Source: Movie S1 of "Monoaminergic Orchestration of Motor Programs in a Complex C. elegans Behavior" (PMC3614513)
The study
The authors use genetics, laser ablation, optogenetics, electrophysiology and behavioural tracking in the nematode Caenorhabditis elegans to ask how the monoamine tyramine and the GABA-releasing motor neurons of the ventral nerve cord act in locomotion and in the escape response to touch.

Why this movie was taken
It belongs to the laser ablation experiments on subclasses of GABAergic motor neurons. The six DD neurons synapse onto dorsal body wall muscles; the VD neurons synapse onto ventral ones. In this animal the DD neurons were killed with a laser (they were identified by Pflp-13::GFP at the L2 larval stage), and it was filmed as a young adult after 1 to 3 days of recovery. Single panel, greyscale, no fluorescent signal shown; the worm is the dark, thin body. An arrow labelled "ventral" in the opening frame marks its ventral side. Printed label: "speed: 25x". Locomotion was recorded at 7.5 frames per second according to the methods; no clock or scale bar is shown. Many frames of the file are duplicates.

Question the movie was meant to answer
How does an animal without DD neurons move forward, and what path does it take relative to its dorsal and ventral sides?

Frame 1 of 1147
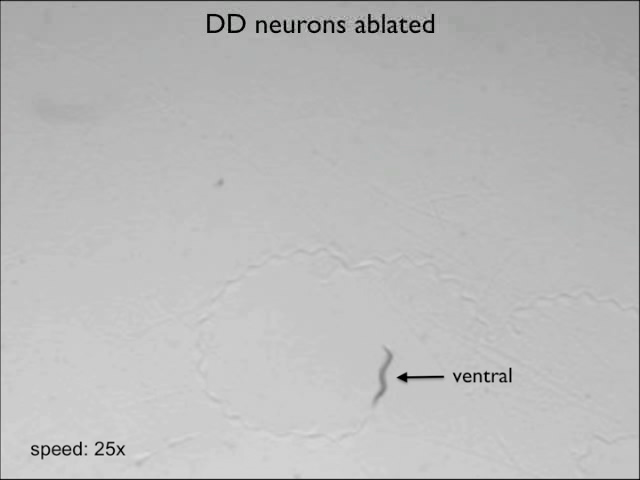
The system is the ventral nerve cord of *C. elegans* and the body wall muscles it drives. The worm crawls on its side, so its dorsal and ventral muscles bend it within the plane of the agar. From other work, acetylcholine-releasing motor neurons contract muscle on one side and also excite GABA neurons that relax the opposite side. Ventral contraction thus recruits DD neurons to relax dorsal muscle, and dorsal contraction recruits VD neurons to relax ventral muscle. Here the DDs are gone, so dorsal muscle has lost its main inhibitory input while ventral muscle keeps its own. The experiment asks whether this imbalance biases the path; excess dorsal contraction should bend it dorsally.

The adult still holds alternating bends, so dorsal and ventral muscles can both contract without DD cells. A wavy groove in the agar meets its lower end, making the upper end probably the head and the groove probably its own recent track. That track curves round in a wide loop, and the arrow places the ventral side on the outside, so the dorsal side faces the loop's interior. This already suggests a dorsal bias, but other worms or earlier passes could have left some of the tracks, and a single frame cannot show movement.

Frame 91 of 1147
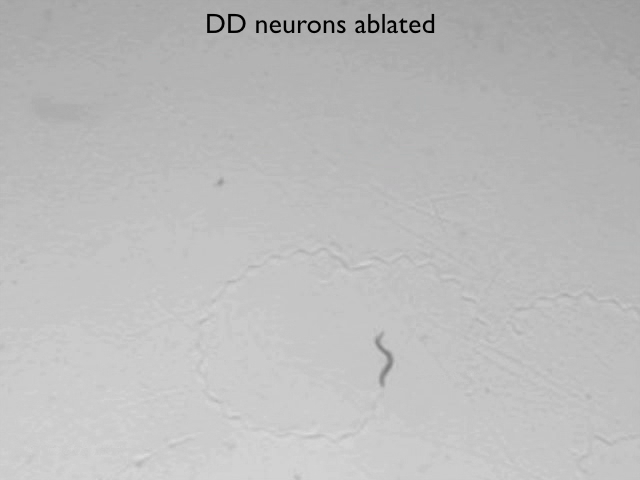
The motor circuit is driving forward crawling without DD cells: the worm has advanced by roughly a third of its body length, its presumed head leading, and the groove now reaches its tail's new position. This supports the earlier reading of which end is the head and of the groove as its own track.

A bend bulging toward the ventral side, so formed by dorsal contraction, lay near the head and now sits at mid-body, at nearly the same place on the agar. The body has probably slid through it as the contraction wave passed tailward, with a new ventral contraction forming behind the head. Dorsal muscle therefore still yields to ventral bending. Cholinergic drive that alternates between the two sides may suffice for this; passive relaxation could help.

The body axis has swung slightly toward the dorsal side, as the bias predicts, but this is no larger than an ordinary head swing, so the path is still too short to judge.

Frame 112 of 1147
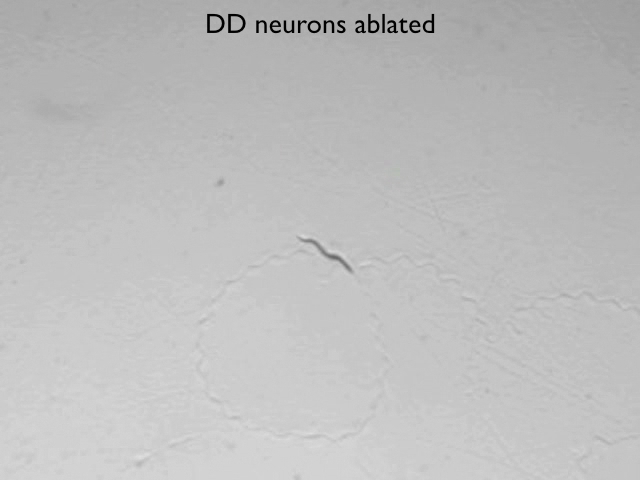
The DD-ablated worm is now steering steadily toward its dorsal side while crawling forward. Over about two body lengths its axis swings by more than 50 degrees into the loop's interior, away from the ventral side. This exceeds a head swing, so the path now supports the dorsal bias. The turn builds up gradually, without a reversal or a sharp deep bend, as expected if each undulation adds a small excess. Probably dorsal muscle, lacking DD inhibition, contracts slightly more strongly or for longer than ventral muscle, which the VD neurons can still relax.

Alternating bends persist, so the loss biases the wave without stopping it. The animal's fresh groove now nearly closes the loop, making the older arc more likely its own. Turning began on agar without a visible groove, but once the head met the old track, groove guidance may have contributed, although the head now lies just outside it.

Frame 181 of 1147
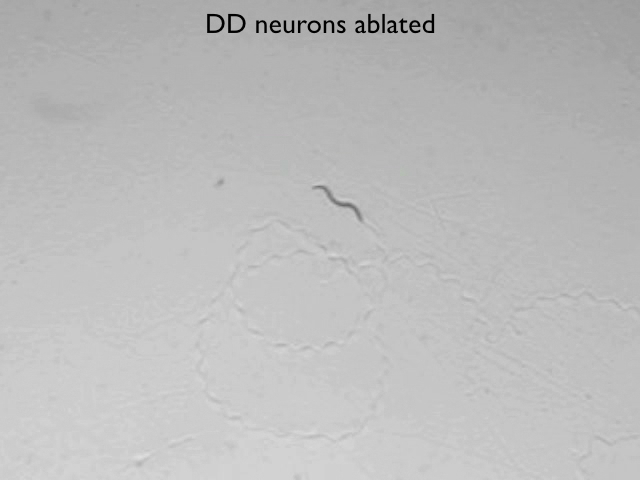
The worm without DD neurons has crawled a complete circle toward its dorsal side, keeping its ventral side outward. Its heading turns through about 360 degrees over roughly seven body lengths, with no visible reversal or sharp reorientation. The new groove shows repeated bends around the whole circle, so the bias is spread over many undulations. Ventral muscle keeps contracting, but dorsal bending probably wins slightly in each cycle because the VD neurons still relax ventral muscle while dorsal muscle lacks its DD-mediated relaxation.

Groove guidance, raised earlier, now looks unlikely as the main cause: the animal crosses the old track and cuts a tighter loop inside it, about two body lengths across. It then exits over its earlier path and starts another arc, displaced from the first, so the turning persists while its curvature varies. Head-driven steering could add to this, since intact worms can also curve; one animal without a control cannot separate the two.

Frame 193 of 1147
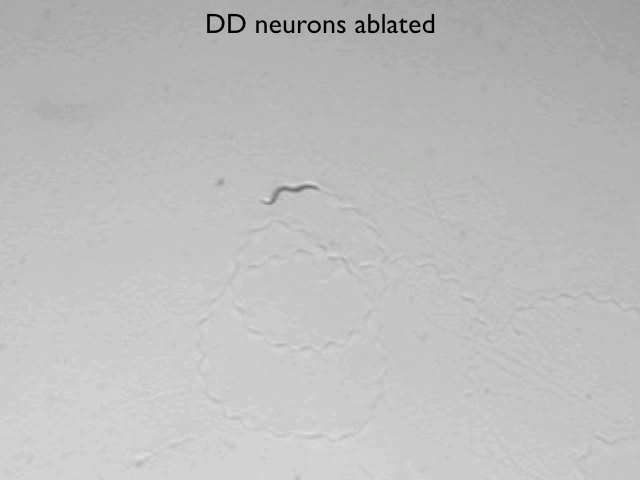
The DD-ablated worm keeps turning toward its dorsal side as it begins another loop. While advancing about one body length, its end-to-end axis swings by roughly 50 degrees, close to the average rate of the completed circle, although part of that swing depends on the phase of the head bend. The fresh groove behind it curves the same way. Since this arc lies on agar with no visible older groove ahead, following a track is an even weaker explanation.

The head bends alternately to both sides, so ventral contraction still competes with dorsal contraction. A dorsal contraction bend, bulging outward on the ventral side, forms near the head and then holds nearly the same place on the agar as the body slides through it. The wave therefore travels tailward with little slip, and propulsion looks largely intact. Missing DD inhibition probably skews the balance within each cycle, while cholinergic motor neurons keep the rhythm; a head steering bias remains possible.

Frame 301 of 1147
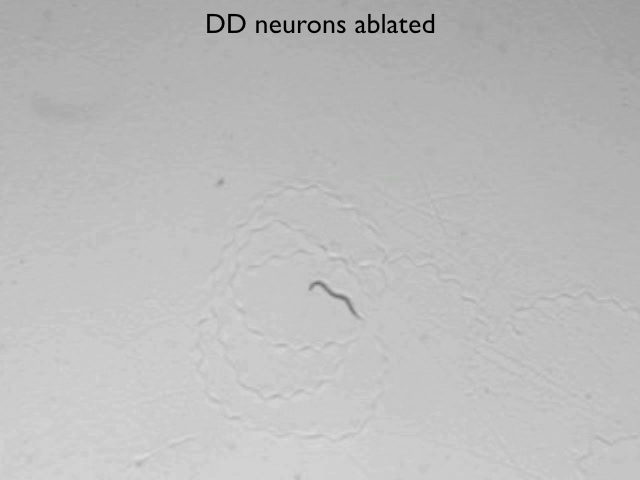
The worm without DD neurons completes most of another loop toward its dorsal side. Its heading swings by about 310 degrees over roughly six to seven body lengths, with no visible reversal. The same turning direction across successive loops fits a standing dorsal bias better than chance steering, which would be expected to change sign at times.

Ventral muscle can still win locally. As the worm enters the old inner circle, its head bends sharply toward the ventral side, then dorsally about a body length later, while its overall path keeps curving dorsally. Cholinergic drive therefore probably keeps the two sides alternating, with the missing DD inhibition tipping each cycle dorsally.

The bias is not a fixed curvature: turning slows midway, then tightens to some 90 degrees over the last body length, partly because of head-bend phase. Head circuits or sensory input probably modulate it. The worm crosses older grooves and spirals inward, which further weakens groove guidance.

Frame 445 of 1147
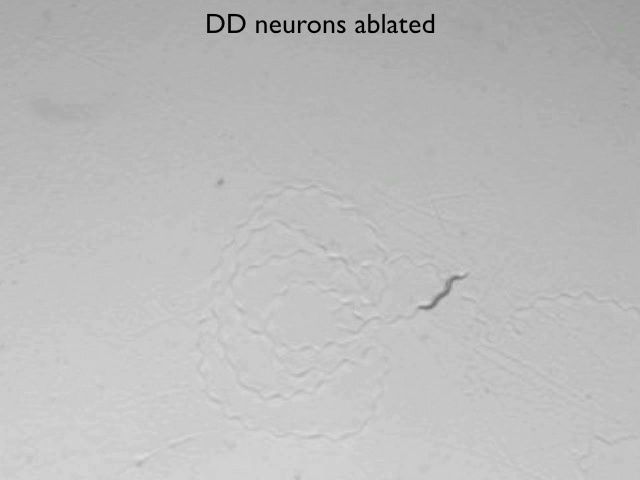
The worm without DD neurons first keeps circling toward its dorsal side, then reverses, turns ventrally and leaves the loops head first. Its heading turns dorsally by roughly 340 degrees over about three and a half body lengths, tighter than the earlier circles, and it crosses the innermost groove rather than following it. This adds to the evidence for a standing dorsal bias during forward crawling.

Between about frames 385 and 401 it backs up twice, by a fraction of a body length each time, with a brief forward step between. Its tail leads and its body slides back through its bends. The axis swings by about 150 degrees toward the ventral side, partly because backing undoes the last dorsal curve, and the head then bends ventrally as forward crawling resumes. From other work, command interneurons switch drive from B-type to A-type cholinergic motor neurons for reversals, and large turns are biased ventrally (PMC5030097). The circuit can therefore still override the dorsal bias for a turn without DD cells. The worm then crawls out slowly, its pale head swinging ahead, and at first curves dorsally by only some 30 degrees in a body length.

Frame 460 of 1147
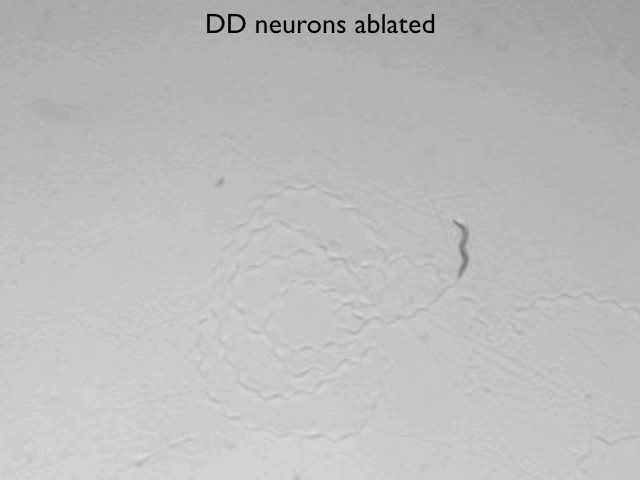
The worm without DD neurons is still crawling forward and is now curving more strongly. Its leading tip is pale and swings repeatedly from side to side ahead of the body, as a foraging head does, while the trailing end tapers to a point like a tail.

Over a little less than one body length, the axis swings by roughly 60 degrees toward the side where the old loops lie. If the animal did not roll over during its turn, this is its dorsal side, although head-bend phase contributes. The bias would then be returning after the ventral reorientation, as expected if dorsal muscle still lacks DD inhibition. Crawling also speeds up here, so each stretch of time contains more undulations in which a dorsal excess can build up. Bends continue along the body, so cholinergic drive still alternates the two sides. The worm turns away from its nearly straight exit line without an obvious groove to follow.

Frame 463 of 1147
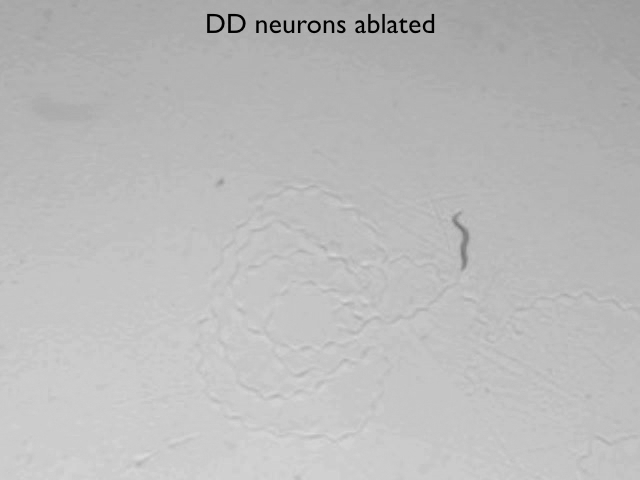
The worm without DD neurons is crawling forward and has just begun the opposite half of its undulation. Its foremost tip, which pointed toward the old loops, now hooks away from them while the body advances by only about an eighth of its length. The tail has moved off the end of its fresh exit groove, which supports forward crawling. If the worm has not rolled over, the loop side is dorsal, so this hook is a ventral head bend.

A ventral swing does not count against the dorsal bias. From other work, motor neurons of the nerve ring drive the head muscles, whereas DD neurons act mainly on dorsal muscle along the trunk, so head bending to both sides should largely survive the ablation. Behind the head, the bend bulging away from the loops stays almost in place on the agar as the body slides through it, so the wave still propagates. The overall axis barely changes, so this interval is too short to show turning.

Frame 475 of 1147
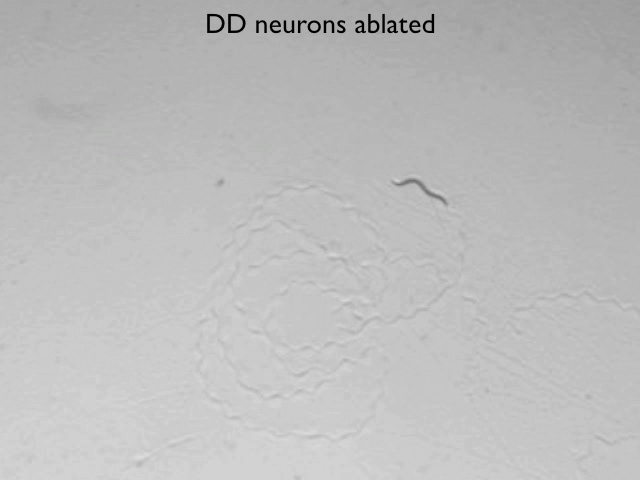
The worm without DD neurons has resumed steady turning, which supports the earlier suggestion that its bias returned after the reorientation. Over slightly more than one body length its axis swings by roughly 60 degrees toward the old loops, bringing the turn since it left them to about 120 degrees. If it has not rolled over, this side is dorsal.

The outward head hook was brief. The head then bends toward the loops, partly straightens and bends that way again, and the axis shifts most during these inward bends, with little recovery between them. Head-bend phase contributes, but the new groove curves too, so the path itself has turned. Probably dorsal contraction gains slightly in each cycle because DD inhibition no longer limits it, though biased head steering would look similar.

The body keeps alternating bends and advances without visible reversal across agar with only faint marks, so no clear groove guides it.

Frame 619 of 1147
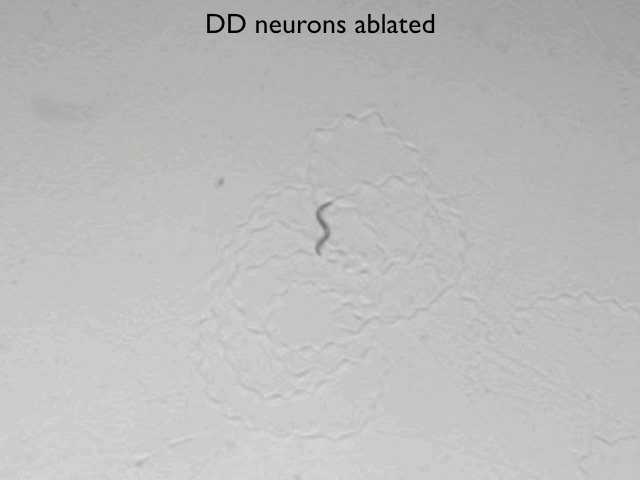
The worm without DD neurons loops persistently toward the same side, presumed dorsal if it has not rolled over, and then begins to reverse. Its heading turns about 510 degrees over seven to eight body lengths. It curves back into the old tracks, swings out again, and cuts a fresh loop about two body lengths wide across unmarked agar before re-entering the older tracks. Groove guidance cannot explain that outer part.

The loops shift position and vary in size, so the animal is not locked into one fixed bend. Scalloped new tracks show that ventral and dorsal bends still alternate. Dorsal contraction probably gains slightly in each cycle because DD inhibition is missing, while head steering may adjust how tight the loop is.

Progress slows on re-entering the old tracks. The worm then backs up twice, around frames 599–605 and 609–617, by about a quarter and then almost half a body length, with a short forward step between. Each reversal swings the axis back by some 45 degrees, as expected when the body retraces its dorsally curved path. Backward waves therefore also form without DD cells, presumably through A-type cholinergic motor neurons. The worm ends this interval nearly still, its head toward the tracks it had just reached.

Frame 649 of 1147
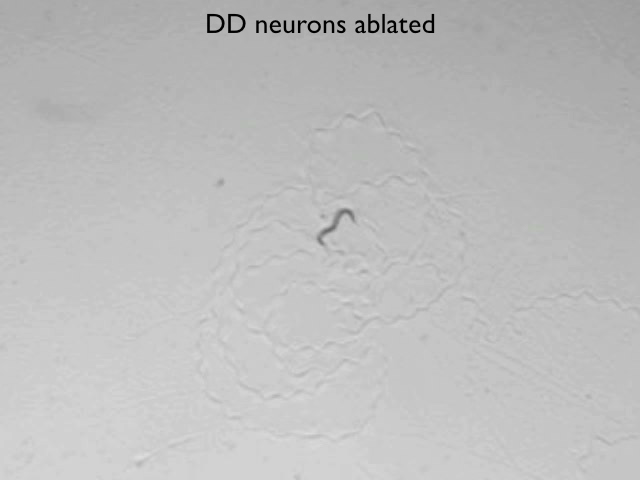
The worm without DD neurons creeps forward, then reverses again. Until about frame 641 its head leads, swinging from side to side, and it advances only about a third of a body length, at roughly a quarter of its usual pace. New bends form behind the head and hold their place on the agar as the body slides through.

The body then takes a shallow C shape, and the tail leads away with a deep hook. With the head identified, this hook is concave toward the presumed dorsal side, so dorsal muscle near the tail contracts strongly as the backward wave starts. Missing DD inhibition could deepen that bend, but one hook cannot show it.

Command interneurons presumably switched drive from B-type to A-type motor neurons, and waves run in both directions without DD cells. Backing up swings the axis by about 60 degrees in the ventral sense, undoing some of the earlier turn; this belongs to the reversal and does not weaken the dorsal bias seen during forward crawling.

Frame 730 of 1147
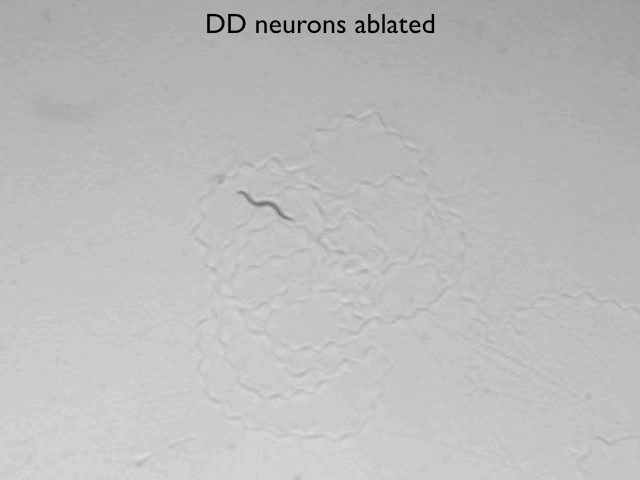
The worm without DD neurons ends its reversal with a deep ventral turn, then runs forward and resumes looping to the presumed dorsal side. Around frames 651–655 the head curls back beside the trunk on the ventral side, in an omega-like bend, and by about frame 660 the worm faces nearly opposite to its heading before the reversal. From other work, such large turns are biased ventrally and involve the SMD and RIV head motor neurons (PMC5030097). Ventral muscle can therefore still bend the body deeply without DD-mediated relaxation of dorsal muscle, so the dorsal bias is not a failure of ventral contraction.

The worm then makes its fastest run of the movie. Its tapered tail trails, and its heading turns dorsally by a little over 360 degrees over five to six body lengths, with no further reversal. A bias that reappears straight after a ventral turn fits a standing imbalance from lost DD inhibition better than a chance run of turns.

Part of the loop crosses unmarked agar, so grooves did not impose it; the worm later crosses old tracks and spirals inside its fresh groove. Turning per unit time falls as crawling slows, but turning per body length does not, so the bias probably builds up with each undulation.

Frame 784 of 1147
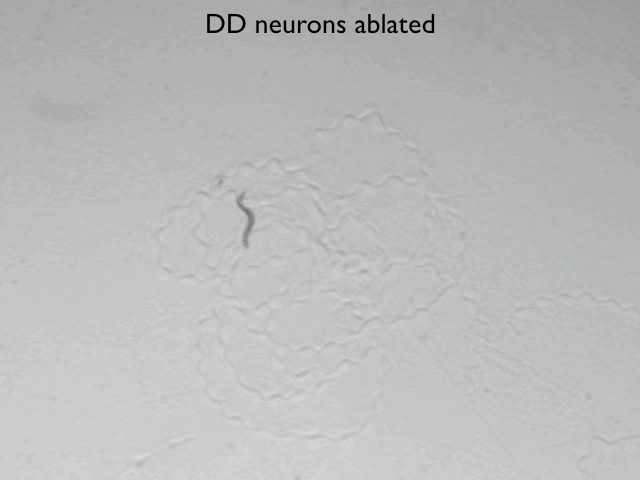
The worm without DD neurons cuts another loop, tighter than the last: its heading swings by roughly 290 degrees toward the same, presumed dorsal, side over about three and a half body lengths, bringing its head back almost to where it began this interval. No reversal is visible, and the outer half of the loop crosses unmarked agar, so old grooves did not impose it.

The turn is sharpest from the outer edge onward, where the trunk folds into a deep bend closing toward the loop's interior, followed by only a shallow counterbend near the head; forward progress also slows there. If that side is dorsal, this shape fits a dorsal contraction that is too strong or too prolonged without DD inhibition. Command from the head could produce the same deep bend, however. More balanced S-shaped bends return as the worm re-enters its old tracks, so ventral contraction still competes and the asymmetry varies between cycles.

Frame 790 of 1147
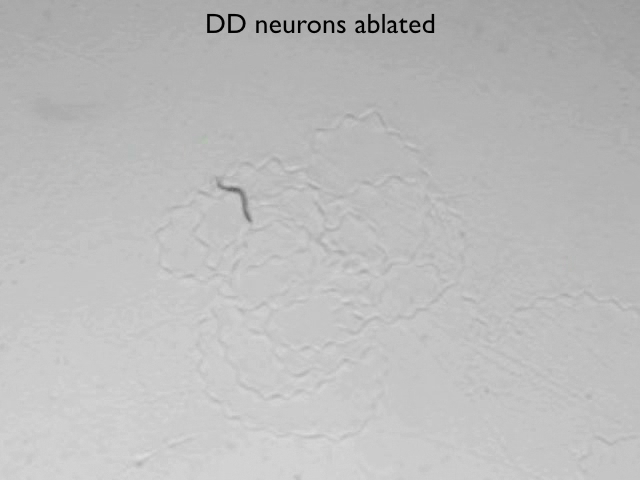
The worm without DD neurons crawls forward about half a body length and starts another turn toward the same side, presumed dorsal if it has not rolled over. Its head first hooks deeply toward the interior of the loop it has just made, then its tip begins to straighten outward. The bend made by this hook stays at nearly the same place on the agar as the body slides through it, and the tail slips out of the previous bend on that side. The contraction wave is thus passed from head to trunk with little slip.

The end-to-end axis swings by about 30 degrees, but much of this may be head-bend phase, so it adds only weakly to the evidence for bias. If the inner side is dorsal, nerve-ring motor neurons probably start the hook, while trunk dorsal muscle without DD inhibition may hold the bend more strongly. The head now reaches an older groove, so surface guidance cannot be excluded here.

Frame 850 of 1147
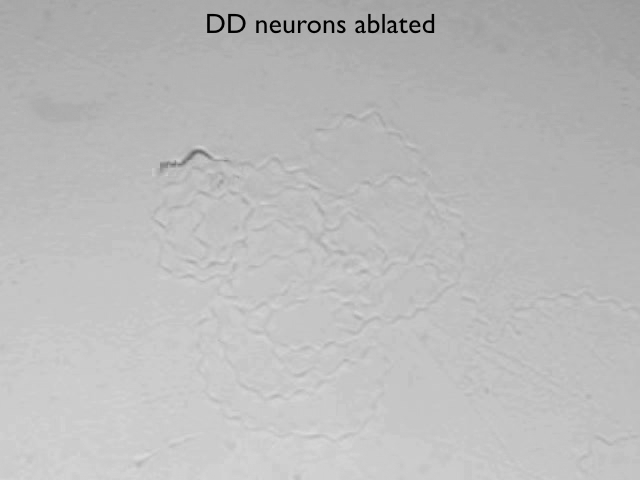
The worm without DD neurons makes another complete loop while crawling forward, again toward the presumed dorsal side. Its heading turns through a full circle plus some 65 degrees over four to five body lengths, with its tapered tail trailing and no visible reversal. This loop is among its tightest, little more than one body length across, so the turn noted in the previous note was the start of a real turn, not just a head swing.

Turning is fairly even around the circle, and the body keeps both dorsal and ventral bends. That fits a small dorsal gain in each cycle, probably from dorsal muscle lacking DD-mediated relaxation, better than one strong turn, though steady head steering could do the same.

The first half of the loop lies close to its recent grooves, which may have helped there. The worm then overshoots its starting point and carries its turn onto unmarked agar, so grooves do not confine it. Its head is too poorly resolved at the end to judge the next bend.

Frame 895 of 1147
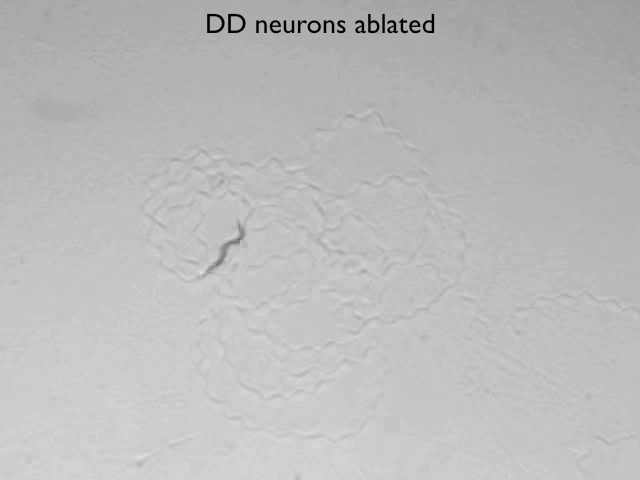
The worm without DD neurons keeps crawling forward and completes more than half of another tight loop toward the same side, presumed dorsal if it has not rolled over. Its axis swings by about 210 degrees over roughly two and a half body lengths, with no visible reversal. The first half of this arc runs on unmarked agar just outside its last circle, so a groove did not impose the turn there; older tracks may help guide the later part.

Crawling slows to about half its pace in the second half. Turning per unit time falls with it, while turning per body length stays near 80 to 95 degrees. Turning therefore follows distance crawled more closely than time, as expected if each undulation adds a small dorsal excess, probably because dorsal muscle lacks DD-mediated relaxation. Steady head steering would give a similar relation.

Midway, the trunk briefly forms one broad bend open toward the interior, then regains an S shape. Opposing contraction thus still returns, presumably through alternating cholinergic drive, while the head finishes with another inward bend.

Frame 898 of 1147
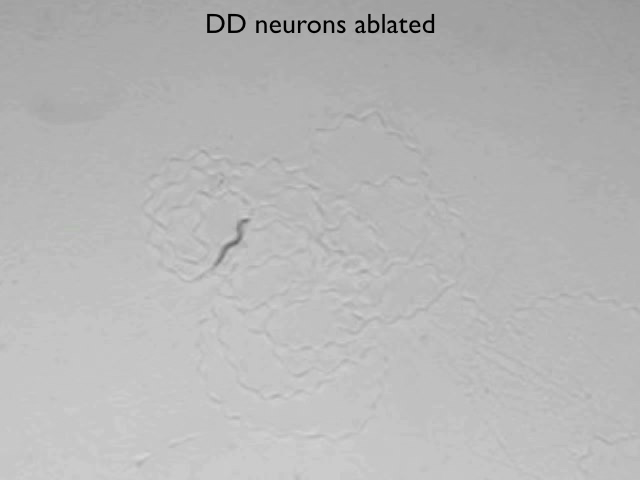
The worm without DD neurons crawls forward by about a fifth of its body length and switches its head bend from the presumed dorsal to the presumed ventral side. Its tip had pointed up and slightly into the loop, though it was blurred there, and now hooks outward. The dorsal bend just behind the head keeps nearly the same place on the agar while the tail draws forward along its groove, so the wave is still travelling tailward with little slip.

The ablation spares the nerve-ring circuit. From other work, its motor neurons alternate head bending and the GABA-releasing RME cells limit head-bend depth, so the head can probably reverse its bend normally while trunk dorsal muscle lacks DD-mediated relaxation.

The end-to-end axis barely changes, so this half-cycle neither supports nor weakens the turning bias. The head is also close to an older groove, which may influence its path.

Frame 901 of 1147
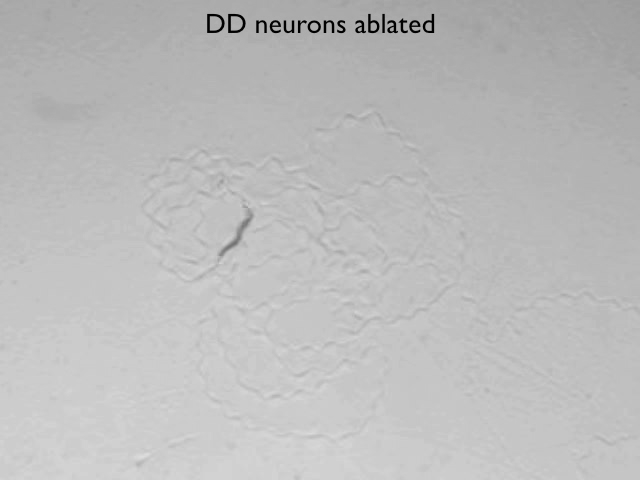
The worm without DD neurons crawls forward by about another fifth of its body length and swings its head back from the presumed ventral to the presumed dorsal side. The outward hook is short-lived: the head first straightens, then its faint tip turns into the loop, leaving a new bend behind the head that bulges outward.

The ventral bend now reaching the front of the trunk is clearly shallower than the hook that began it, while the dorsal bend at mid-trunk stays almost in place on the agar as the body slides through it. If the loop's interior is dorsal, this is the asymmetry expected when trunk dorsal muscle, without DD-mediated relaxation, resists ventral bending. However, the hook may have been only a brief exploratory head swing that the nerve-ring circuit never passed on fully.

The body axis changes by less than head-bend phase can explain, so no turn is shown yet. The head also meets an older groove that curves inward, which may guide this bend.

